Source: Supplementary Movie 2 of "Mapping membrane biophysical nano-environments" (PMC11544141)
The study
The authors image single molecules of di-4-ANEPPDHQ, a dye whose emission colour depends on lipid packing, as they bind the plasma membrane of live RAMA27 rat mammary fibroblasts. Each localisation gets a generalised polarisation (GP) value from two colour channels: high GP means more ordered membrane, low GP more disordered. Their JOSEPH algorithm groups nearby points of similar GP into domains.

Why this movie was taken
To follow domains over time in one region of an untreated live cell. It shows analysis output, not raw fluorescence. Left: polygons are convex hulls of the segmented domains, coloured by GP (blue low, magenta high; colour bar at far left); hulls can overlap. Right: histogram of domain areas (µm²) for the same window. Each movie frame analyses a window of 2000 camera frames (50 ms each, 100 s in all); the window moves by 10 camera frames (0.5 s) per step, so successive windows share most of their data. The printed clock runs from 00:00 to 01:40 (min:s), apparently the window's shift from the start. Scale bar 500 nm.

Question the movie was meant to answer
How do the position, shape, area and GP of the segmented domains compare from window to window, and can any dynamics be seen on this timescale?

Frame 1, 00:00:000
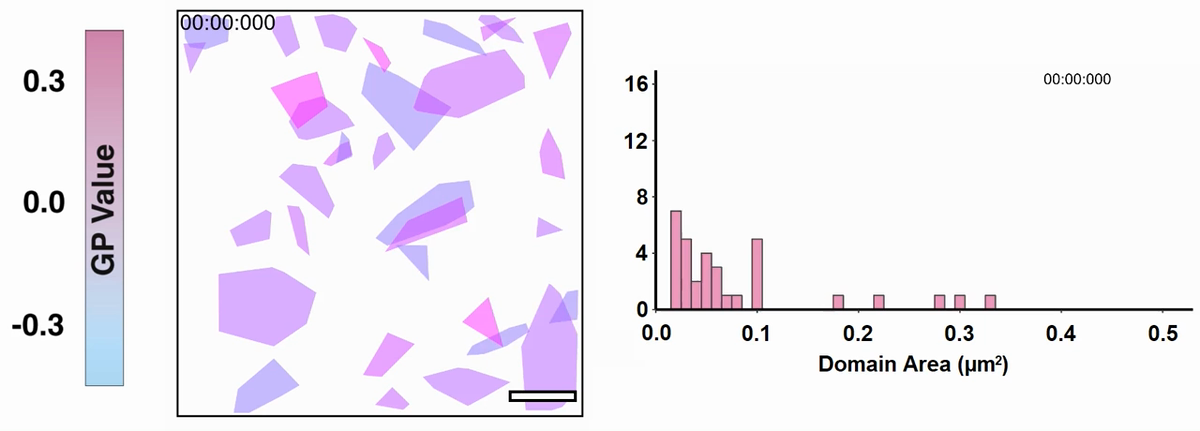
The plasma membrane of this living fibroblast is a fluid bilayer of phospholipids, cholesterol and proteins, whose lipids pack more tightly in some places than others. Saturated lipids and cholesterol generally favour order, while unsaturated lipids loosen it; in other fibroblasts, the branched cortical actin network confines phospholipids in compartments about 80–150 nm wide [PMC4484492]. di-4-ANEPPDHQ emission shifts to the red in a more polar surrounding, so looser, wetter membrane usually reads as lower GP. Cholesterol and the membrane's electric field also shift it directly [PMC5802044, PMC13112443], so GP is an indirect report of packing. At the lipid mobility measured in those cells, a lipid crosses a patch this size in well under a second, so a domain recovered from 100 s of dye binding is a time-averaged local environment, not a fixed set of molecules. The experiment asks whether these environments persist, move or remodel.

In this first window, the untreated membrane is already heterogeneous. About 33 domains lie in a region roughly 3 µm across; most cover 0.1 µm² or less, and five reach about 0.18–0.33 µm². Most have intermediate GP, with a few markedly ordered patches and several disordered ones. Ordered and disordered hulls sometimes overlap, which may mean close neighbours or environments that alternated within the window, though convex hulls also exaggerate overlap. Blank areas are membrane without a segmented domain, not necessarily membrane of one uniform packing.

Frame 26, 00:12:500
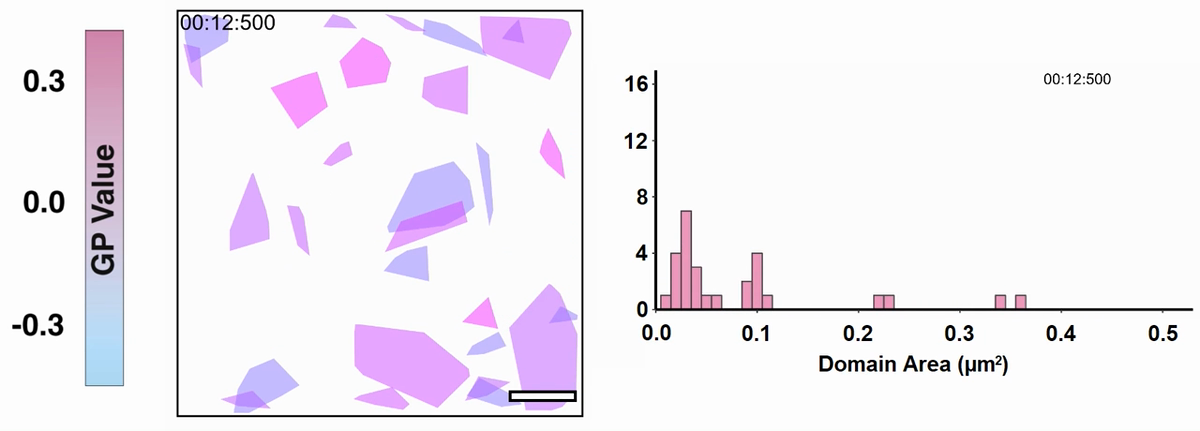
The membrane keeps several local packing environments in place while others come and go. The markedly ordered patch in the upper left and the small ordered one near the lower right hold position and GP, as does a disordered patch at the lower left. Such fixed positions suggest that something slower than lipid diffusion holds them, perhaps anchored proteins or cortical actin, though about 87% of the data is still shared with the first window.

Large domains of intermediate GP are less stable. One of about 0.3 µm² on the left vanished within 2 s, when only 2% of the data had been replaced, and another, of more than 0.4 µm² at the right edge, was mapped for only about 2 s. They probably fell below the grouping threshold rather than dissolved. The central ordered–disordered pair was lost by 3.5 s and recovered at 7.5 s, which also points to borderline segmentation. Domain count ends at about 28 rather than 33, with most domains still small.

A small patch near the right edge reads as more ordered at 4.5–5.5 s and again from 7.5 s, a candidate for real tightening. The new ordered patch beside the upper-left one needs later windows to confirm it.

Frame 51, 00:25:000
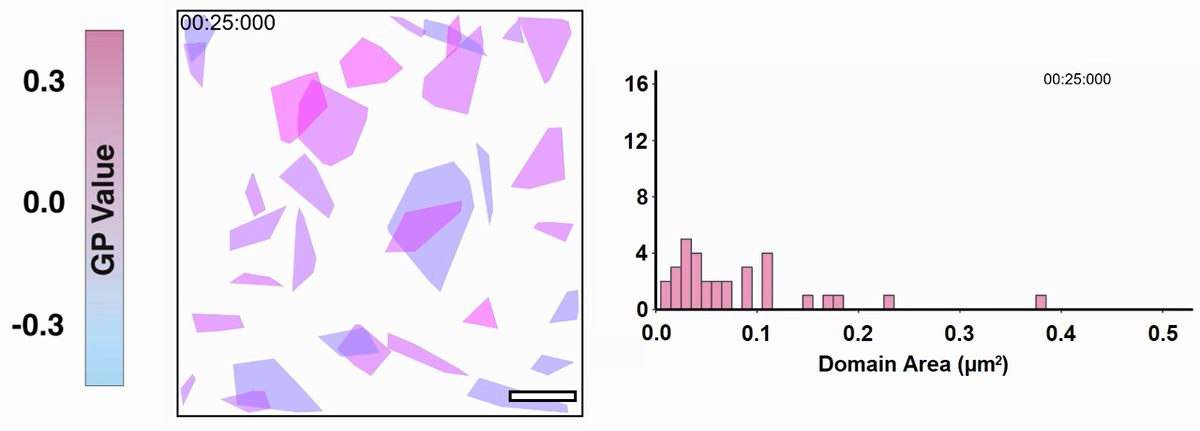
The membrane's most strongly ordered sites again prove its most stable. Both ordered patches in the upper left hold position and GP throughout, so the newer one is now supported, as does the small one at the lower right. The disordered lower-left patch drops out only at 23 s and the thin disordered sliver beside the central domain also stays, though three-quarters of the data is still shared with the first window.

Intermediate-GP membrane is regrouped. Along the lower edge, one of two domains near 0.35 µm² contracts at 15 s and the other is gone by 19 s, leaving only small patches by 20.5 s. Meanwhile, a domain that soon reaches about 0.23 µm² appears beside an upper-left ordered patch at 15.5 s and persists. The central disordered domain fragments, then returns joined with its lower neighbour by 19.5 s and reaches about 0.38 µm², while the ordered band across it remains. These abrupt splits and mergers probably reflect borderline grouping more than lipid flow.

The right-edge patch shrinks, then gives way to a larger intermediate domain by 23 s, weakening my suggestion of lasting tightening there. Domain count recovers to about 32, so the overall mosaic is maintained.

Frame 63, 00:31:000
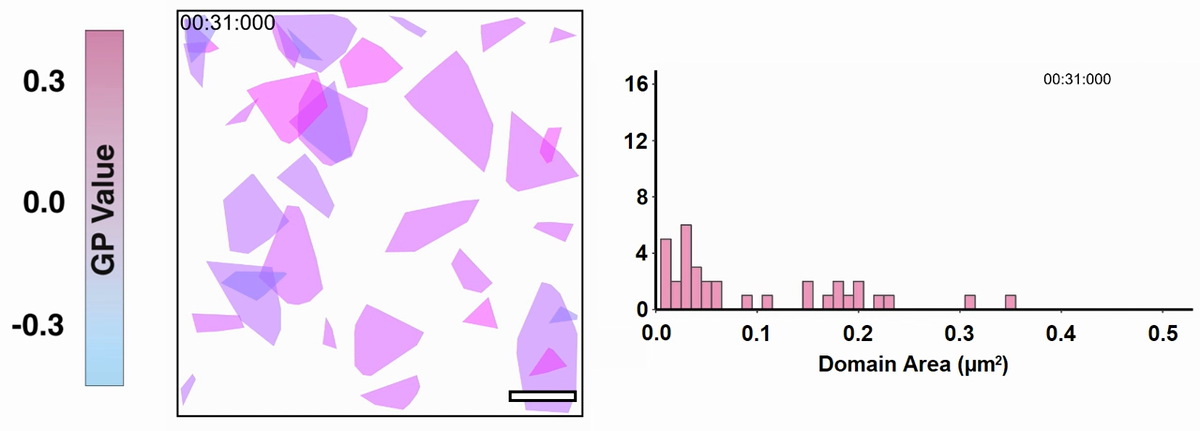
The membrane keeps its ordered sites but loses the disordered ones that had seemed equally stable. Both ordered patches in the upper left remain, one extending to the left, as does the small one at the lower right. The thin disordered sliver beside the central domain is lost at 25.5 s, and the lower-left patch flickers and vanishes by 27 s. The central disordered domain reaches about 0.42 µm², collapses to a sliver at 28.5 s and is gone at 31 s, leaving the more ordered band that crossed it. Disordered sites are therefore less durable than my earlier notes implied.

Elsewhere, intermediate-GP membrane is grouped into larger domains, at the upper right and along the left side; a lower-GP one appears at the lower right. Domains of 0.15 µm² or more rise from five to twelve, and the total is about 34. Only 6% of the data was replaced, in abrupt steps, so borderline grouping probably contributes more than lipid coalescence. The ordered spot at the right edge flickers, so it is not evidence of tightening.

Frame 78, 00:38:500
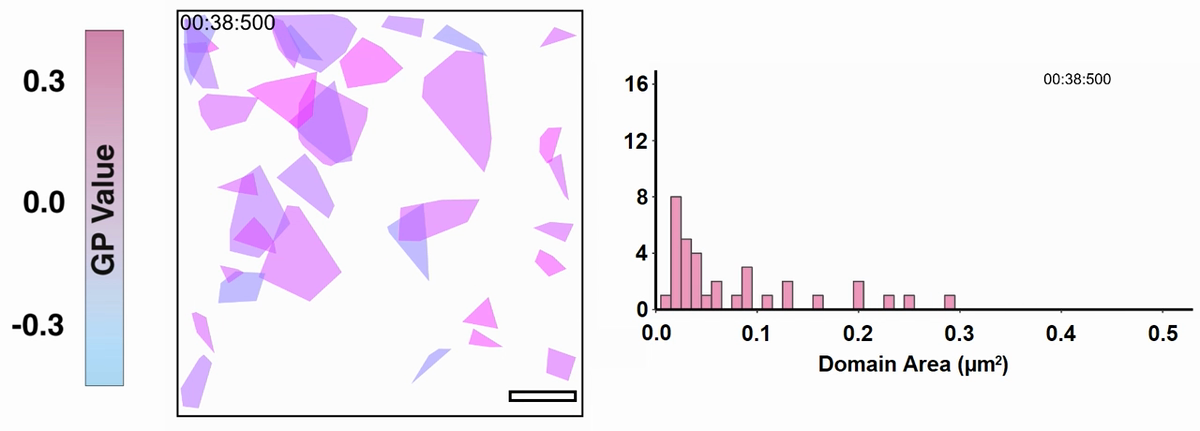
The membrane loses most of its mapped ordered sites and then recovers them, around one upper-left patch that never drops out. That patch and its overlapping neighbours stay put, but the second upper-left ordered patch, the small ordered site at the lower right and the right-edge spot are all missing from 34 to 35.5 s and back in place by 36 s. Losses this synchronous suggest a shift in what the grouping accepts rather than separate patches loosening together. Total count dips to 23 at 35.5 s and recovers to 34, while domains of 0.15 µm² or more fall from twelve to six.

At the centre, a disordered domain reappears at 34.5 s while the ordered band is missing, and contracts to a sliver at 35 s; the band is back by 36 s and the two then overlap. My last note wrote this disordered site off too soon: it recurs in place, so the local difference in packing probably persists near the detection threshold. A disordered sliver near the upper-right edge also holds from 33 s, though its persistence needs later windows.

The left-side domains merge to about 0.45 µm², split, largely vanish and partly return, while the upper-right domain disappears and recovers. With only 7.5% of the data replaced, this reversibility favours regrouping over lipid reorganisation. One upper-left patch is now the firmest evidence for stable order.

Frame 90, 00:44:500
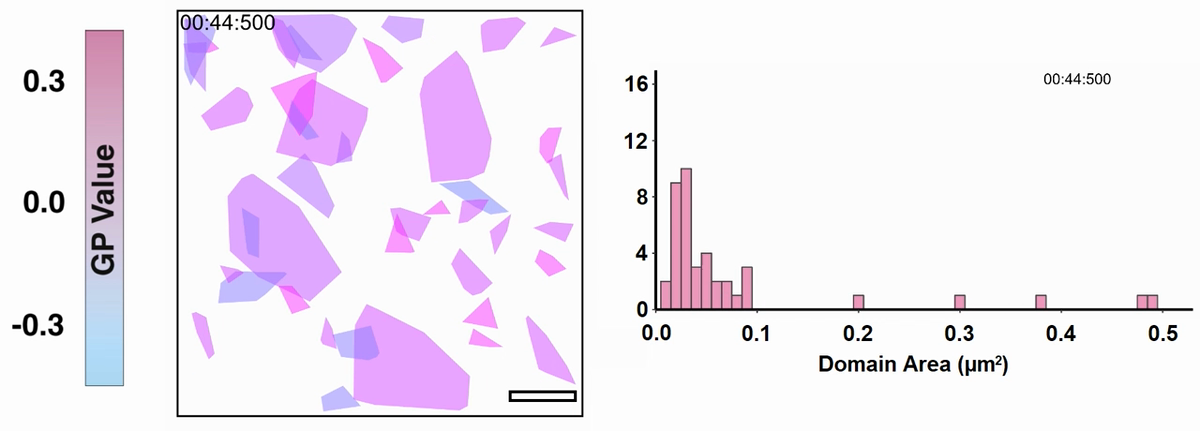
The membrane again keeps its ordered sites while the packing environment around them is regrouped. Both upper-left ordered patches stay in place but shrink by 41.5 s, one losing its leftward extension, so sites seem more durable than boundaries. The overlapping neighbours are less fixed than I said: the lower-GP one gives way to an intermediate domain with disordered slivers inside, which is briefly replaced by a larger lower-GP hull nearby. The lower-right ordered patches also persist. At the right edge, the ordered spot lies inside a low-GP hull from 40 to 44 s, which may be a tight core in looser membrane.

Left-side membrane merges by 40 s into one domain of about 0.48 µm², drops out at 42 s and returns at 42.5 s, with a disordered sliver inside from 41 s. The upper-right domain vanishes and returns, and one at the lower edge grows, contracts and regrows. With only 6% of the data replaced, such reversals still favour threshold grouping over lipid flow. Total count rises to about 41, split between small domains and five of 0.2 µm² or more.

Disordered sites remain unreliable: the upper-right sliver is lost by 40 s and the central one by 42 s. Two new lower-edge patches need later windows.

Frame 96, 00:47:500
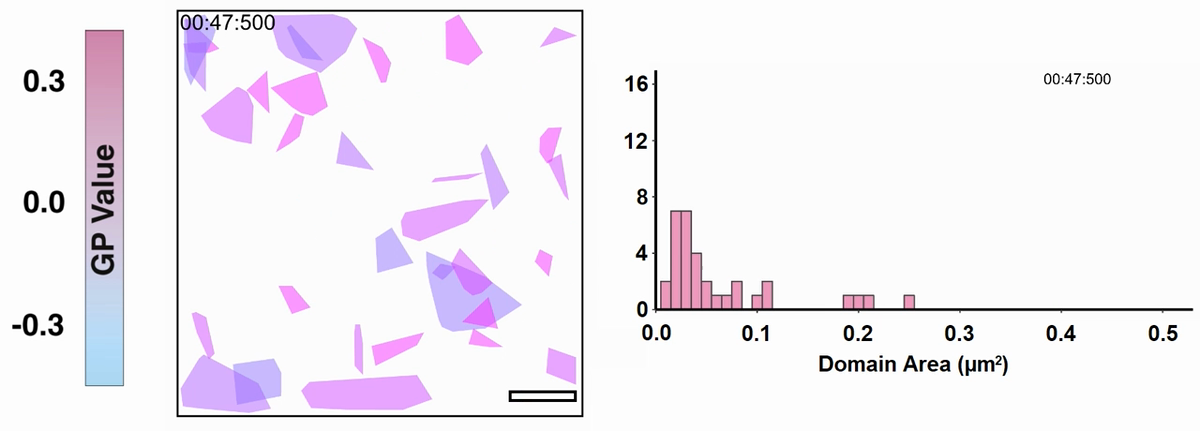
The membrane's broad intermediate-GP environments drop out of the map, while its strongly ordered sites in the upper left and lower right remain. All five domains above about 0.25 µm² present at 47 s are gone half a second later, including the left-side domain and the one overlapping an upper-left ordered patch. That step replaces only 0.5% of the data, so a real packing change could hardly shift a 100 s average this fast. Links between weakly contrasted areas probably fell below threshold together.

The upper-left ordered patch stays after its overlapping neighbour is lost, which suggests its GP contrast does not depend on that grouping. Nearly half the data now differs from the first window, strengthening the case for a persistent ordered site.

Disordered membrane is less fixed. The left-side patch and the two lower-edge ones are lost by 46.5 s, but low-GP membrane is mapped again at the lower-left site, empty since 27 s, so that site may recur. A new low-GP domain appears around the lower-right ordered patches only at 47.5 s. Two domains near 0.2 µm² along the lower edge have held since 46.5 s. Domain count falls to about 33.

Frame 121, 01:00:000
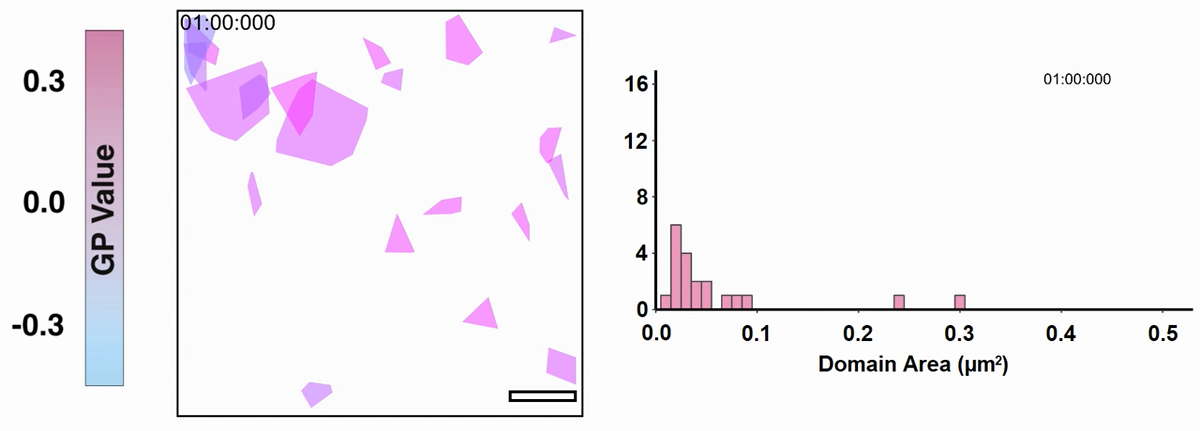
The membrane's mapped mosaic thins out, leaving mainly its upper-left environments and scattered small patches. Broad intermediate-GP domains first return: the left-side one is back at about 0.48 µm² by 48.5 s, which supports my view that its earlier loss was a grouping failure. A right-side one reaches 0.42 µm² by 51 s, around the ordered spot at that edge. The left-side one drops out at 54.5 s and returns smaller only briefly, while the right-side one contracts at 55.5 s and is gone by 58 s. Domain count peaks near 38, then falls to 20. Sparser dye localisations or weaker packing contrast could each explain this, so it need not mean the membrane became uniform.

One of the two ordered patches in the upper left drops out at 56 s. The other stays throughout, and by 58 s an intermediate domain of about 0.30 µm² overlaps it. With 60% of the data now replaced since the first window, that site looks durable even though its surroundings are not. The small ordered site at the lower right also stays in place to 60 s.

Most disordered patches are transient, but the low-GP cluster in the upper-left corner holds throughout, so my claim that disordered sites are unreliable was too broad.

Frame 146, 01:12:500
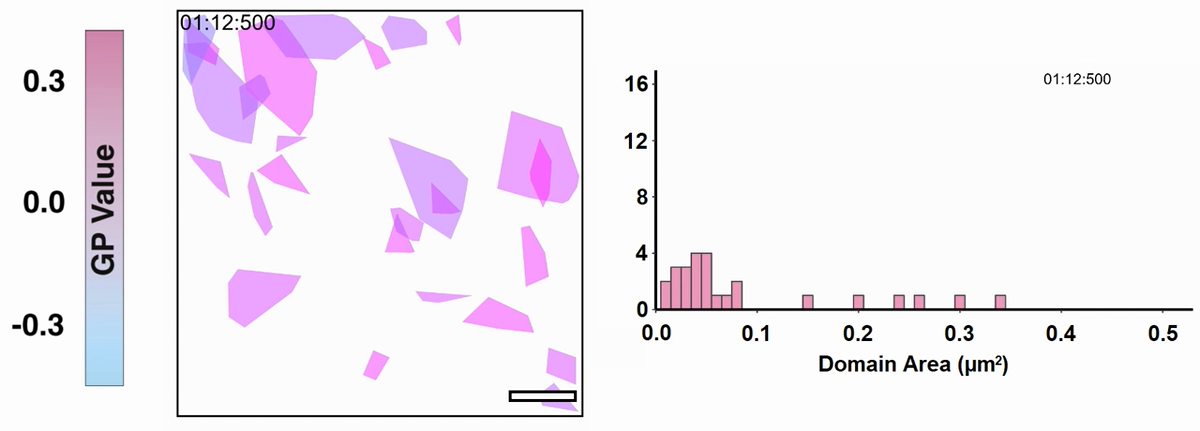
The membrane's mapped mosaic fills in again, supporting threshold loss over lasting homogenisation as the cause of the sparse 60 s map. Domains rise from 20 to about 32 at 68 s and end near 26, while those of about 0.15 µm² or more go from two to six. A central domain of about 0.45 µm² is mapped only in the 66 s window, again more like regrouping than lipid flow.

The upper-left ordered site outlasts the hulls around it, until a short gap. Its intermediate host drops out by 64.5 s, yet the ordered patch keeps its position and high GP to 70 s. From 70.5 to 71.5 s the site itself is unmapped, its first absence, while one intermediate domain of about 0.47 µm² is drawn beside it. By 72 s a more ordered domain covers the site again, next to a less ordered one. Three missing windows, with high GP on either side, fit a lapse in grouping better than loss of order.

The low-GP corner cluster persists without a gap. At the right edge, an ordered spot lies inside a low-GP hull at 60.5 s and inside an intermediate domain reaching about 0.30 µm² from 66.5 s, suggesting a local packing bias near the detection threshold.

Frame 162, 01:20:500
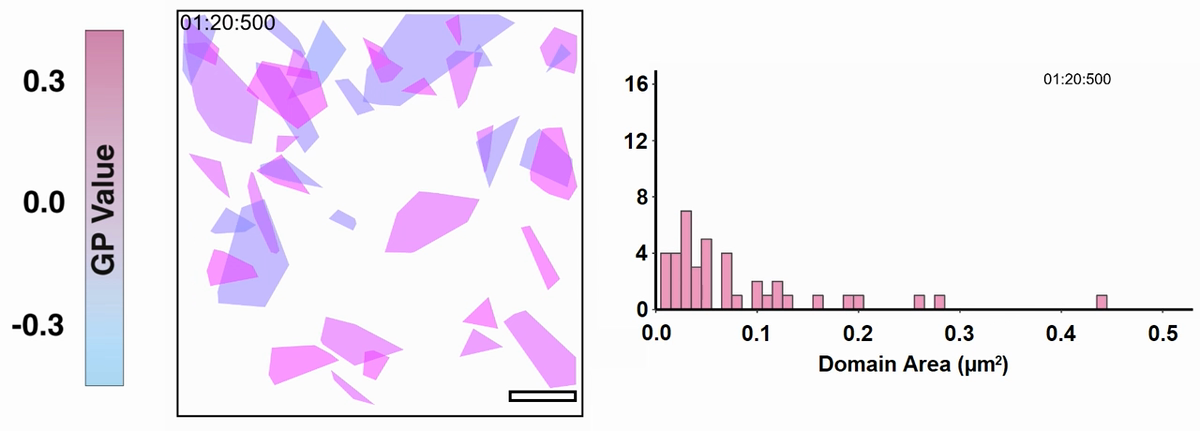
The membrane keeps a steep packing contrast in the upper left while the rest of its mosaic is regrouped. The more ordered domain there contracts by 75 s, then stays beside its less ordered neighbour and the low-GP corner cluster through 80.5 s. With about 80% of the data replaced since the first window, this adjacency is now the best evidence for a durable local difference, so the single-domain grouping near 70.5 s was only temporary.

Elsewhere, a left-side low-GP domain of about 0.45 µm² spans 74.5–76.5 s, gives way to small intermediate patches, and a smaller low-GP one returns by 80.5 s, suggesting a recurrent bias toward looser packing. The central pair lasts to 78.5 s and is lost by 79 s. The small ordered site at the lower right is unmapped from 74 to 78.5 s, then returns in place.

Domain count then jumps from about 24 to 40 within 1.5 s, with the last step, at 80.5 s, laying low-GP hulls across ordered ones, including one of about 0.44 µm² at the upper edge. With only 1.5% of data replaced, the algorithm has probably resolved overlapping GP populations, rather than the membrane loosening broadly.

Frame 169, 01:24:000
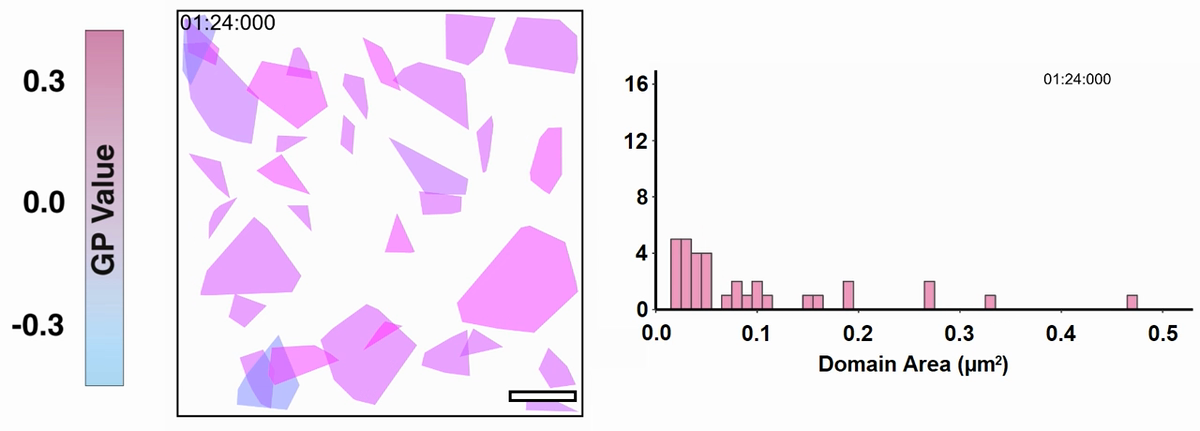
The membrane's apparent co-existence of loose and tight packing ends abruptly, while its upper-left contrast survives. Low-GP hulls persist across ordered ones until 83.5 s, spread to the lower edge at 81.5 s, and include an upper-edge domain that grows to about 0.49 µm². At 84 s nearly all are lost in one step, leaving low-GP membrane mainly in the upper-left corner and at the lower left. Count falls from about 42 to 33, and a relatively ordered domain of about 0.47 µm² appears at the lower right.

Only 0.5% of the data changed in that step, so the cell did not tighten its membrane in half a second. The same localisations were probably regrouped, with loose and tight populations pooled into intermediate domains. The left-side domain now reads as intermediate, weakening the looser-packing bias I proposed there.

The ordered upper-left domain, its less ordered neighbour and the corner cluster appear under both groupings, with 84% of the data replaced since the first window. This strengthens the case for a real, lasting local difference.

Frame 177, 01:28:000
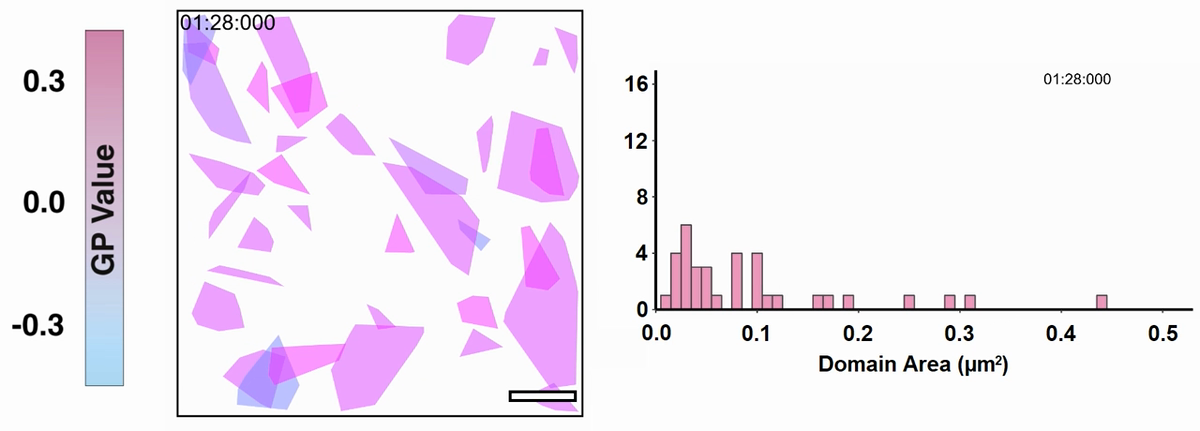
The membrane's loose-packing signal returns and fades again around the same upper-left contrast. Low-GP hulls reappear at the centre, left side and lower edge at 84.5 s and last to 85.5 s, but by 86 s low-GP membrane is mapped mainly in the upper-left corner. My last note was therefore wrong to call the co-existence ended. Switching back and forth while only 4% of the data is replaced fits mixed GP populations that the algorithm alternately separates and pools. Because the left side again read as low-GP, its looser component remains plausible.

By 87 s, broad intermediate domains form at the centre, right edge and lower right, the last at about 0.44 µm², and the lower-left low-GP patch returns. The right-edge ordered spot again sits inside a less ordered domain, supporting a recurrent local bias.

In the upper left, the corner cluster and its less ordered neighbour persist, but the neighbour narrows and the ordered domain shrinks under a new intermediate hull. Their contrast outlasts their boundaries.

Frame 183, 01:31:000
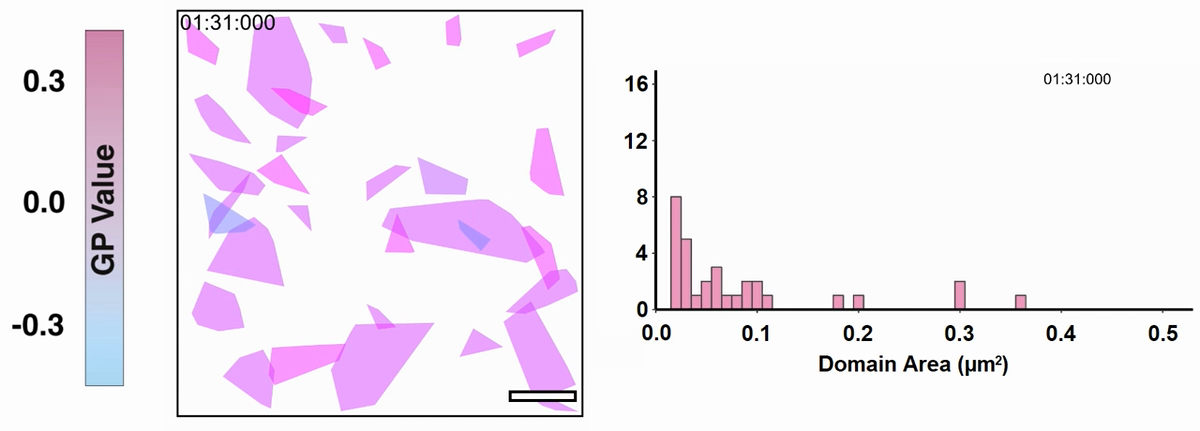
The membrane's upper-left corner loses its mapped loose-packing signal, the feature I had treated as most durable. The low-GP cluster holds until 90 s and is gone at 90.5 s, leaving the small ordered patch it had overlapped, while the less ordered neighbour shrinks to a short intermediate patch. Only 0.5% of the data changed in that step, so the loose component probably fell below the grouping threshold rather than tightening. Even so, my claim that this contrast outlasts its boundaries was too strong.

Order proves steadier here: the right-edge spot stays in place whether its surrounding domain is mapped or not, as does a small ordered patch toward the left side. The adjacent upper-left ordered domain holds to 90.5 s, then contracts under a broad intermediate hull. The small lower-right ordered site is the exception, unmapped from 88.5 s.

The lower-left low-GP patch drops out by 88.5 s. The centre is mapped as one intermediate domain of about 0.36 µm² at 88.5–89 s, then as other broad intermediate domains, one persisting to 91 s. Domain count dips from 35 to about 25 and recovers to about 31, again favouring regrouping.

